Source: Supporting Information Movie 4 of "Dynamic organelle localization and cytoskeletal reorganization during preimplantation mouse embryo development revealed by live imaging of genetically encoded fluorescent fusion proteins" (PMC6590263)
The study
The authors film mouse embryos from reporter lines that carry a single copy of a fluorescent fusion protein gene at the ROSA26 (R26) locus, each marking a particular part of the cell, during development before implantation.

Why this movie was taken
It compares a nuclear reporter inherited from the mother with one inherited from the father in the same embryo. R26-H2B-EGFP females were crossed with R26-H2B-mCherry males, so the EGFP allele is maternal and the mCherry allele paternal. Both are histone H2B fusions that label chromosomes and nuclei. Top left: DIC (transmitted light). Top right: H2B-EGFP (green). Bottom left: H2B-mCherry (red). Bottom right: empty. The fluorescence panels are maximum intensity projections of confocal sections 5 µm apart. The embryo was in culture at 37°C, filmed from the two-cell through blastocyst stages, one frame per hour, 52 frames. No clock or scale bar is visible in the first and last frames.

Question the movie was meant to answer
How do the green and red nuclear signals each behave over the recording, and how do they compare with each other?

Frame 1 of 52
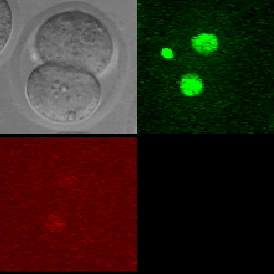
The mouse embryo is at the two-cell stage: two blastomeres, each with one interphase nucleus, sit inside the zona pellucida. In mouse, early cleavage runs on RNA and protein stored in the oocyte. The embryo's own genome is transcribed weakly in the late zygote and strongly at the two-cell stage, while maternal transcripts are degraded. Cleavage, compaction and blastocyst formation normally follow.

The cross separates these two supplies. The oocyte could make H2B-EGFP from the maternal allele and pass it on, whereas H2B-mCherry should require transcription of the sperm-derived allele, since sperm bring almost no cytoplasm.

Right now the inherited supply dominates. H2B-EGFP already fills both rounded nuclei, and the lower one lies where DIC shows small round bodies, probably nucleolar precursors. A third, compact EGFP mass lies beside the cleft between blastomeres and is most likely a polar body, whose chromatin came from the oocyte.

H2B-mCherry is barely above background, as faint patches over both nuclei, slightly clearer in the lower cell. Because the bright polar body has no mCherry counterpart, EGFP bleed-through is an unlikely source. The paternal allele has probably just begun expression, although slow mCherry maturation could make its onset look later than it was.

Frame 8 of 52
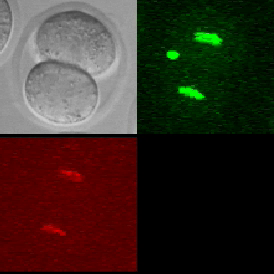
Both blastomeres have entered their second cleavage mitosis, almost in step. Their nuclei stayed rounded for about six hours, then within the last hourly interval the chromosomes condensed and lined up as narrow bars, most likely metaphase plates seen edge-on. The nucleolus-like bodies of the lower cell are gone in DIC, as expected once nucleoli disassemble and the nuclear envelope breaks down. Neither cell has cleaved. In mouse, this division follows a long G2 during which the major wave of genome activation occurs.

H2B-EGFP remains the stronger signal, and the interphase nuclei grew slightly mottled and perhaps dimmer beforehand. H2B-mCherry stayed faint through interphase, becoming only a little clearer, and now marks both plates. Much of that sharp gain probably reflects chromatin packing into a smaller volume, rather than a burst of synthesis. Still, paternal-allele H2B is clearly incorporated into chromosomes before the four-cell stage. The probable polar body still lacks mCherry, again arguing against bleed-through.

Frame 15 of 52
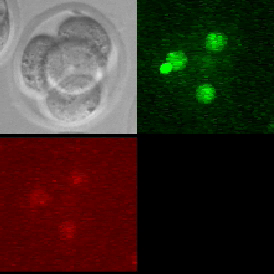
Both blastomeres completed anaphase and cytokinesis within an hour of the metaphase plates, giving a four-cell embryo that has stayed in interphase for about six hours since. The daughters soon shifted into a roughly tetrahedral packing, with one blastomere overlapping the others in DIC. Only three nuclei are clear. A faint EGFP haze among them is probably the fourth, in that overlapping cell near or beyond the edge of the confocal stack, so its dimness need not mean weak expression.

The new nuclei were small and bright just after division, then swelled, dimmed and became mottled in H2B-EGFP as chromatin decondensed. Sharing of histone between daughters, and perhaps loss of maternal message, probably adds to the dimming, which suggests that new synthesis is not yet outpacing dilution. The compact polar body stays bright.

H2B-mCherry fell back to faint, diffuse nuclear patches with no clear rise since, supporting compaction as the cause of its metaphase peak. Paternal-allele output therefore remains modest.

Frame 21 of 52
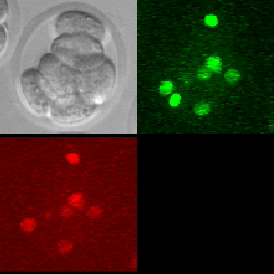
The embryo has gone through its third cleavage and is now at about the eight-cell stage. Its blastomeres are still distinct in DIC, so it has not compacted. After four more hours of interphase, the visible cells entered mitosis nearly together. One reached late anaphase with two separated chromosome sets, while two others were still at or before metaphase. The daughters of that early divider are probably among the dimmer nuclei, which have had longer to decondense. Six nuclei are clear and a seventh is faint; the deep fourth blastomere's division was not resolved, and depth may also dim nuclei.

H2B-mCherry climbed clearly through late interphase, by about half in each visible nucleus over four hours although the nuclei were also growing. Packing cannot explain that, so paternal-allele product was already accumulating in the four-cell embryo. It then sharpened on mitotic chromosomes and stays evident in the reforming nuclei, roughly matching EGFP's pattern. H2B-EGFP held steady before mitosis, perhaps because embryonic synthesis now offsets loss of the maternal supply. The probable polar body remains EGFP-bright with almost no mCherry.

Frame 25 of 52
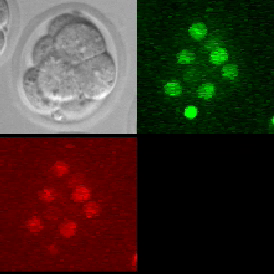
The eight-cell embryo is in interphase and appears to be starting compaction. The blastomeres rearranged within the first hour, then flattened against one another, and several boundaries became hard to see in DIC, although outer cells still bulge. In mouse, E-cadherin adhesion and actomyosin contractility drive this step.

The daughter nuclei swelled and lost their post-mitotic brightness as chromatin decondensed. Six are clear, and two EGFP hazes are probably the remaining, deeper pair, completing eight. H2B-EGFP then held roughly steady, while H2B-mCherry dipped with decondensation and became slightly clearer over the last two hours in most nuclei. Because these nuclei did not shrink, the small gain suggests paternal-allele synthesis and reporter maturation, rather than chromatin packing.

The probable polar body now shows a very faint mCherry spot, so its lack of mCherry is not absolute. Simple bleed-through explains this poorly, because the same body was saturated in EGFP but had no mCherry at the two-cell stage; autofluorescence as it degenerates is possible. Its far weaker mCherry, despite the brightest EGFP, still argues that most blastomere mCherry is genuine.

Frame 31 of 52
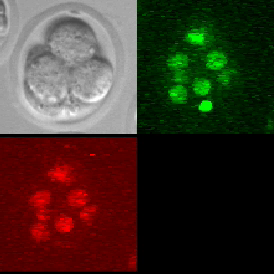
The eight-cell embryo spends most of this interval in a long interphase, then begins its fourth cleavage, about ten to eleven hours after the last. In the final hour one blastomere's chromatin collapses from a round nucleus into a bright, irregular mass, probably prometaphase or metaphase. One or two deeper nuclei may be condensing too, but most remain round and large, so this division looks less synchronous than the first one filmed.

Compaction is incomplete: contacts flattened for several hours, but clefts deepen again as mitosis starts. Mitotic rounding could explain this in the dividing cell. The polar body's sudden shift suggests that the embryo also moved, which may exaggerate the change elsewhere.

H2B-mCherry rises gradually in nuclei that stay large, so paternal-allele product is accumulating rather than merely condensing. H2B-EGFP changes less, holding steady or rising slightly, as expected if embryonic synthesis now sustains it. Both reporters mark the same nuclei, while the polar body remains EGFP-bright with only a faint mCherry trace.

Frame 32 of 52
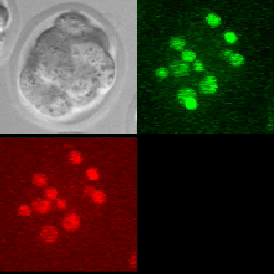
The embryo is partway through its fourth cleavage, and its blastomeres have fallen out of step. Within this hour the distinct nuclei rise from about seven to eleven. Eight are small and mostly compact, the size expected of newly separated daughters, while three stay large and mottled, probably interphase nuclei yet to divide. That fits roughly four divisions, with one or more deep nuclei unseen, although the hourly step and the embryo's rearrangement prevent pairing sisters with confidence. DIC agrees, with smaller bulging cells at the periphery and no smooth compacted outline. Division has probably loosened or delayed compaction.

All eleven nuclei carry both reporters, so maternal- and paternal-allele histones are passed together to the daughters. H2B-mCherry is now about as easy to see as H2B-EGFP. Condensed chromatin explains much of the daughters' brightness, but mCherry also stays clear in the large nuclei, consistent with accumulated product. The polar body, now beside one large nucleus, remains EGFP-bright without evident mCherry.

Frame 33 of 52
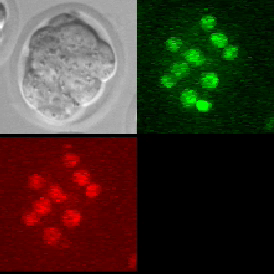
The newly formed daughters are entering interphase, and the embryo is compacting again. Their nuclei swell into rounder, mottled discs within the hour, and none still shows tightly condensed chromosomes. DIC shows the blastomeres pressed together, with most internal boundaries hard to see, though a few cells still bulge. This supports the idea that division only interrupted compaction; adhesion and cortical tension are probably pulling the cells together as mitotic rounding relaxes.

About nine nuclei are clear, plus a faint one near the edge of the embryo. The drop from eleven most likely reflects overlap in projection or depth, since the central nucleus looks elongated enough to be two. The three large nuclei show no clear sign of dividing.

H2B-EGFP dims in the daughters as chromatin spreads, whereas H2B-mCherry stays clear in the same nuclei. Its persistence after decondensation supports real accumulation of paternal-allele product. The polar body stays EGFP-bright with, at most, a trace of mCherry.

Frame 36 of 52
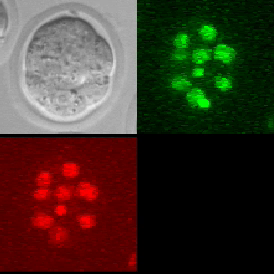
The late blastomeres are catching up with the fourth cleavage while the embryo seals into a compact morula. Of the three large nuclei left undivided, two enter mitosis about three hours after the earlier group's daughters appeared. One condenses into an irregular bar, probably a metaphase plate, then gives way within an hour to two bodies on either side, probably its daughters. The other is replaced by two compact chromatin sets on opposite sides of its former position, probably in late anaphase or telophase, though one overlaps an older nucleus. The third, beside the polar body, stays large and mottled.

DIC shows the peripheral bulges flattening into a nearly smooth outline, as expected if adhesion and cortical tension dominate again. No cavity is evident. Only about nine nuclei separate clearly, probably because tighter packing increases overlap.

Both reporters follow the same mitotic chromosomes. H2B-mCherry now matches H2B-EGFP in clarity in most nuclei, so paternal-allele product remains abundant through division. The undivided nucleus is the exception, with less mCherry for its EGFP than its neighbours. The polar body has at most a trace of mCherry.

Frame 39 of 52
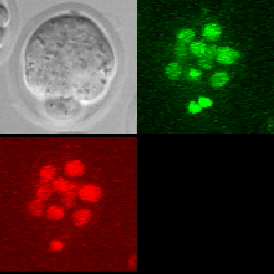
The last large nucleus, which seems to have missed the fourth-cleavage wave, finally divides, about seven hours after the first daughters appeared. It stays round and mottled, even ring-like, for two more hours. Within the last hour two compact chromatin bodies appear on opposite sides of its former position: one in a cell that bulges from an otherwise smooth morula, the other inside, over an older nucleus. They are probably sister chromosome sets in late anaphase or telophase. Mitotic rounding, with cortical tension overcoming adhesion, would explain the bulge. A dying cell being excluded would not account for the inner body, although that body is not cleanly separated from the nucleus beneath it.

The reporters support this pairing. The straggler's nucleus had only about half as much mCherry as EGFP on the display scale, against about 0.8 in most nuclei, and both compact bodies carry a similarly low balance. Its chromosomes still hold clear H2B-mCherry once packed, unlike the equally compact, EGFP-bright polar body next to the bulge.

Elsewhere, the recent daughters swell into interphase nuclei, with roughly ten or eleven now resolvable. H2B-mCherry remains strong in most as they enlarge, so paternal-allele product persists after mitosis. No cavity is evident.

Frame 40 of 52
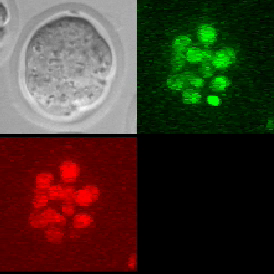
The last straggler has left mitosis and been drawn back into the morula. Within the hour its outer chromatin mass becomes a rounder, mottled nucleus beside the polar body, and the compact inner chromatin body softens into a small nucleus just inside it. Both have less H2B-mCherry for their EGFP than most neighbours, the imbalance the straggler had before dividing, so they are probably its two daughters. The bulge also flattens into an almost continuous outline, so the cell was rounding for division rather than being expelled or dying. Two separate nuclei favour completed cytokinesis, although no membrane is resolved between them. A broader, dim nucleus farther along the flank is more likely an older one exposed by the rearrangement.

Both reporters dim in these daughters as chromatin spreads, which supports packing as the source of the earlier brightness. Elsewhere, H2B-mCherry stays strong in interphase nuclei, broadly matching H2B-EGFP. The polar body stays compact and EGFP-bright, with only a trace of mCherry. No blastocoel is evident.

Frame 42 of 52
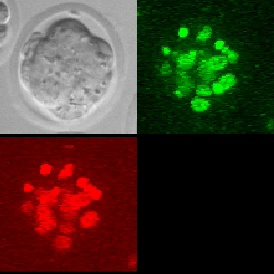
The outer cells have begun the fifth cleavage, about ten hours after the first daughters of the fourth appeared. The morula stays smooth with interphase nuclei for the first hour; then at least four compact chromatin bodies appear around its periphery, replacing some of the large nuclei there. Some are probably newly separated daughters and others condensed chromosomes, but hourly sampling misses the intermediates. DIC shows nearby cells bulging with deep clefts, so mitotic rounding has probably reopened compaction locally. Several inner and lower nuclei stay large and mottled, so division is asynchronous. No blastocoel is evident.

Both reporters mark the compact bodies strongly, so packing explains much of this brightness, on top of H2B-mCherry that was already abundant in interphase. The polar body, now against a large nucleus, remains EGFP-bright without its own mCherry focus. Two adjacent lower nuclei are weaker in mCherry than in EGFP. They are possibly the straggler's daughters, which would favour completed cytokinesis, though lineage is uncertain after this movement.

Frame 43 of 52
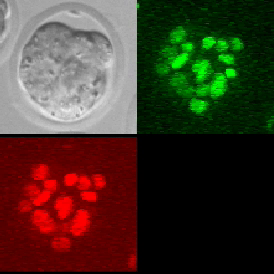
The fifth cleavage is spreading through the morula, while cells that divided first return to interphase. Most of the compact chromatin bodies around the periphery have given way to small, rounder, mottled nuclei, including a row of three or four beneath the remaining notch, probably decondensing daughters. A dense bar, seen with both reporters farther along the embryo's flank, is probably a metaphase plate seen edge-on. About fifteen nuclei are now separable, with the central irregular mass possibly hiding more. The tall bulge has sunk and its clefts are shallower, so contacts are probably tightening again as rounding relaxes. No blastocoel is evident.

H2B-mCherry stays strong as daughters decondense, but the reporters' ratio varies. Two lateral nuclei are dim in H2B-EGFP yet clear in mCherry, perhaps because depth weakens EGFP more. The two lower nuclei still show the reverse, which depth alone explains poorly, suggesting a persistent cell difference. The polar body has shifted away from the large nucleus, and its isolated EGFP spot lacks mCherry.

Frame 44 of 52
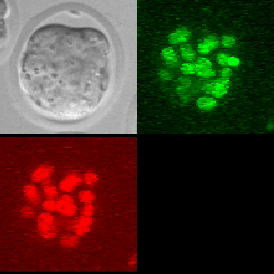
The fifth-cleavage cells are returning to interphase and being pulled back into the compact morula. The dense bar on the flank, read as a metaphase plate, is gone, and smaller mottled nuclei now lie on either side of its former position. They are probably its daughters, although surrounding nuclei also moved, so the sisters cannot be paired securely. Almost no chromatin remains tightly condensed, and about fifteen nuclei separate, several overlapping. DIC shows the bulges lowered and the notch reduced to a shallow dip, as expected when mitotic rounding ends and adhesion and cortical tension regain control. No blastocoel is evident.

H2B-mCherry stays strong through this decondensation, so abundant paternal-allele product, not packing alone, accounts for it. The reporter mismatch also persists: the lateral pair remains dim in H2B-EGFP but clear in mCherry, while the lower nuclei show the reverse. The polar body now abuts a nucleus carrying both reporters, yet still has no mCherry focus of its own.

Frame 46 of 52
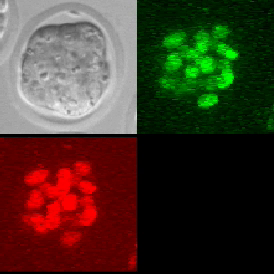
The morula is mostly in interphase after the fifth cleavage and is tightening while its nuclei shift position. In DIC, the dip left by the rounded cells lingers for an hour, then flattens into an almost continuous outline, as expected if adhesion and cortical tension are drawing the outer cells together. No metaphase plate or clearly separating chromosome pair appears. A flank nucleus ends as a bright EGFP crescent, but its mCherry stays broad and oval, so overlap or a tilted nucleus is likelier than mitosis. No blastocoel is evident; if fluid has begun to collect, it is below what DIC resolves here.

H2B-mCherry stays strong throughout this division-free interval, supporting sustained paternal-allele product. The mismatches also persist: the lateral group is plain in mCherry but hazy in H2B-EGFP, whereas the lowest nucleus stays EGFP-bright and mCherry-weak. That nucleus keeps its ratio as its neighbours move, favouring a stable cell difference, possibly in reporter synthesis. The polar body remains EGFP-bright beside a nucleus carrying both reporters, without a distinct mCherry focus.

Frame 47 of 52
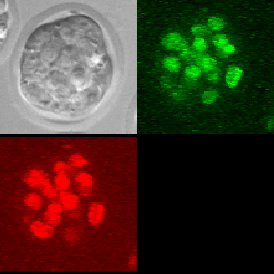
The compact morula may be starting to cavitate. In DIC, bright patches and rounded internal contours appear within the hour, mostly on the flank, while the embryo enlarges slightly and its flat side bows out toward the zona. Small fluid pockets between cells would explain this. In mouse, outer cells pump ions, water follows, and tight junctions hold it in. A focus shift or vesicles inside cells could look similar, and no single blastocoel is clear yet.

The flank nucleus that looked like an EGFP crescent is now a whole, mottled oval with both reporters, confirming overlap or tilt rather than mitosis. It has moved outward from a dimmer inner nucleus, as expected if fluid is separating them.

H2B-mCherry stays strong in most nuclei. The lateral group remains mCherry-plain and EGFP-hazy. The lowest nucleus dims in both reporters by a similar fraction, about 40%, so it has probably moved deeper or turned. Its balance barely changes, at roughly 0.6 mCherry to EGFP on the display scale against about 0.8 in typical nuclei, so the mismatch survives this move and still looks like a property of the cell. The polar body still has no distinct mCherry focus.

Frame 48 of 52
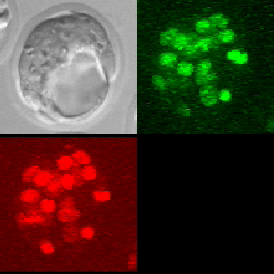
The embryo has become an early blastocyst: a single blastocoel now fills much of one side, pushing most cells toward the opposite side. This supports last hour's reading of fluid pockets. In mouse, ion pumping draws water in, and microlumens between cells coalesce into one lumen; such merging could explain the speed, since the embryo enlarges only slightly.

Cells bordering the cavity are probably becoming trophectoderm, with nuclei that project over the lumen likely lying in its wall. One wall cell has probably divided: the large flank nucleus is replaced by two compact, EGFP- and mCherry-bright bodies, above and below its former site. The upper EGFP body is bilobed, probably a daughter overlapping the polar body. The lateral mCherry group also resolves into a bar and a compact body, from division or separation by fluid.

H2B-mCherry remains strong in most nuclei. The lowest nucleus stays mCherry-weak but EGFP-visible right beside a bright daughter, strengthening the case for a real cell difference.

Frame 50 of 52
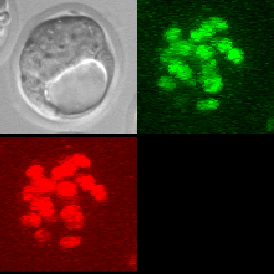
The early blastocyst's single blastocoel grows a little, then partly deflates. In the first hour the cavity widens and the inner cells flatten their lobed surface into a smooth boundary, as expected if fluid pressure and cell adhesion even it out. In the second hour its outline loses about a third of its area in DIC, while the embryo as a whole shrinks only slightly. Fluid probably escaped, by leakage or contraction of the wall, but one focal plane cannot give volume, so a shift of focus or tilt may contribute.

The cell that divided in the cavity wall has left mitosis. Its lower daughter's compact chromatin becomes a flattened, mottled nucleus along the wall, suggesting a thin trophectoderm cell. The upper EGFP pair briefly separates into a daughter carrying both reporters and a polar body with no mCherry focus, confirming the earlier overlap. The lateral mCherry bar and compact body also soften into rounder nuclei, consistent with recent division.

H2B-mCherry remains strong after decondensation, sustaining evidence for paternal-allele expression. The mCherry-weak nucleus now partly overlaps a stronger neighbour but still shows the mismatch, while the lateral nuclei remain weaker in EGFP.

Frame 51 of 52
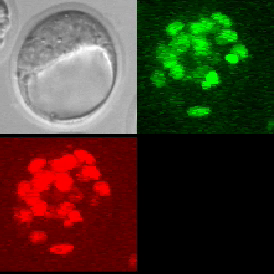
The blastocyst has resumed expanding, so the earlier shrinkage was only a brief setback. In DIC the cavity enlarges within the hour, the embryo fills more of the zona, and the remaining cells are pressed into a shallower cap. Ion-driven water influx probably outpaces leakage and stretches the wall: the far wall nucleus becomes a thin spindle moving outward with it, as expected of a flattening trophectoderm cell.

A large nucleus over the cavity gives way to a compact, two-lobed body carrying both reporters. It is probably entering mitosis, although a dying cell's condensing chromatin could look similar until daughters appear. Its EGFP is among the brightest while its mCherry is only moderate, so it may be the mCherry-weak nucleus, now separated from a deeper neighbour showing the opposite balance.

The polar body has come clear of the adjacent daughter nucleus, and its bright EGFP has no matching mCherry focus. H2B-mCherry stays strong in most interphase nuclei, while one lateral nucleus along the wall is plain in mCherry but almost lost in EGFP.

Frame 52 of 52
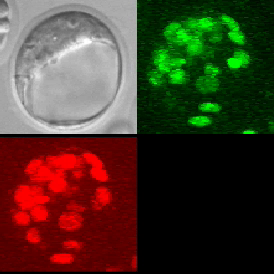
The blastocyst keeps expanding while one cavity-wall cell probably completes mitosis. Its compact two-lobed chromatin is gone, and two new mottled nuclei lie on either side of its former position, one flattened along the wall like trophectoderm. Together they hold about as much H2B-EGFP as the two-lobed body did, which favours division over death, although the upper one could instead be an older mCherry-weak nucleus that lay nearby. The large, dim nucleus between them is probably the older, deeper neighbour. In DIC the cavity widens and the inner cells form a thinner cap, so fluid influx probably still exceeds leakage.

Both probable daughters carry clear H2B-EGFP but weak H2B-mCherry, as if they inherited the mother's imbalance; the large nucleus and the lateral wall nucleus show the reverse. Depth may contribute, but neighbouring wall nuclei also differ.

Over the recording, H2B-EGFP is present from the two-cell stage, consistent with maternal supply later sustained by embryonic synthesis. H2B-mCherry starts barely detectable, rises a little through the two-cell stage and more steeply from the late four-cell stage, and now marks nearly all embryonic nuclei, while the polar body still lacks a distinct mCherry focus. Display brightness cannot rank the two proteins' absolute amounts.

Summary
The mouse embryo first uses oocyte RNA and protein, then expresses its own genome. H2B-EGFP can come from both supplies; paternal H2B-mCherry requires embryonic transcription.

At 0 h, both nuclei of the two-cell embryo contained clear EGFP and barely detectable mCherry. The blastomeres reached metaphase at 7 h and divided by 8 h. The third cleavage occurred around 19–20 h, and the eight-cell embryo began to flatten. The fourth started around 30 h, loosened compaction and was asynchronous: one cell divided only around 38–39 h. A smooth morula formed between these events. A fifth cleavage began around 41 h, locally reopening clefts as cells rounded up. Probable fluid pockets appeared at 46 h and a single blastocoel at 47 h. The cavity lost about a third of its outline between 48 and 49 h, then roughly doubled by 50 h and was still expanding at 51 h. Compaction after the third cleavage and a lumen after the fifth match the usual mouse order (PMC8096435). Ion pumping and tight junctions probably drive expansion, while wall cells flatten like trophectoderm.

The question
H2B-EGFP is clear in nuclei from frame 1 and dims as daughter chromatin decondenses. Summed over the embryo it stays roughly level to about frame 19, then about doubles by the end. H2B-mCherry is barely detectable in frame 1 and rises a little through the two-cell stage. It sharpens on the metaphase plates of frame 8, but each plate's total signal is about that of the nucleus before it, so this is packing. After staying modest at four cells it climbs from about frames 15–19, by about half per nucleus before the third cleavage. It then increases several-fold through the eight-cell and morula stages. By frames 40–52 it is strong in most nuclei, largely the same ones as EGFP, and both follow chromosomes through division.

The movie clearly answers how the visible signals differ: EGFP starts high and changes about twofold, whereas mCherry starts near background and rises steadily. It only partly explains why: maternal carry-over fits, but old and new EGFP cannot be separated, maturation and detection differ, and display saturation prevents comparing absolute amounts.

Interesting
1. The last cell to finish the fourth cleavage had weak mCherry for its EGFP (about 0.5–0.6 on the display scale, against about 0.8 in most nuclei). Two compact chromatin bodies with the same imbalance straddled its site in frame 39, and two nuclei with it persisted into the blastocyst. One probably divided again in frames 51–52. Delayed genome activation or unequal paternal-allele expression could explain it. Depth alone does not, because equally EGFP-bright nuclei had more mCherry. Confidence is high for the mismatch, moderate for the lineage to the early blastocyst, low for its link to timing. Test with finer tracking, swapped-colour crosses and nascent-RNA imaging.

2. The probable polar body stays EGFP-bright throughout. It has no mCherry at the two-cell stage and only a trace later. Long-lived oocyte-made H2B on silent chromatin could explain this; the trace may be autofluorescence. Confidence is high for the pattern, moderate for the cause. Photobleach it and look for recovery, and label nascent RNA.

3. The blastocoel becomes a single large cavity between frames 47 and 48, partly deflates by frame 50, then re-expands. Mouse blastocoels form as microlumens at cell contacts coarsen into one cavity (PMC8445475); rapid merging, then leakage or contraction, could explain this. Confidence is high for the cavity, moderate for the deflation and low for the mechanism, since hourly sampling and a single DIC plane limit it. Image junctions and fluid tracer every few minutes, and inhibit Na/K-ATPase or myosin.

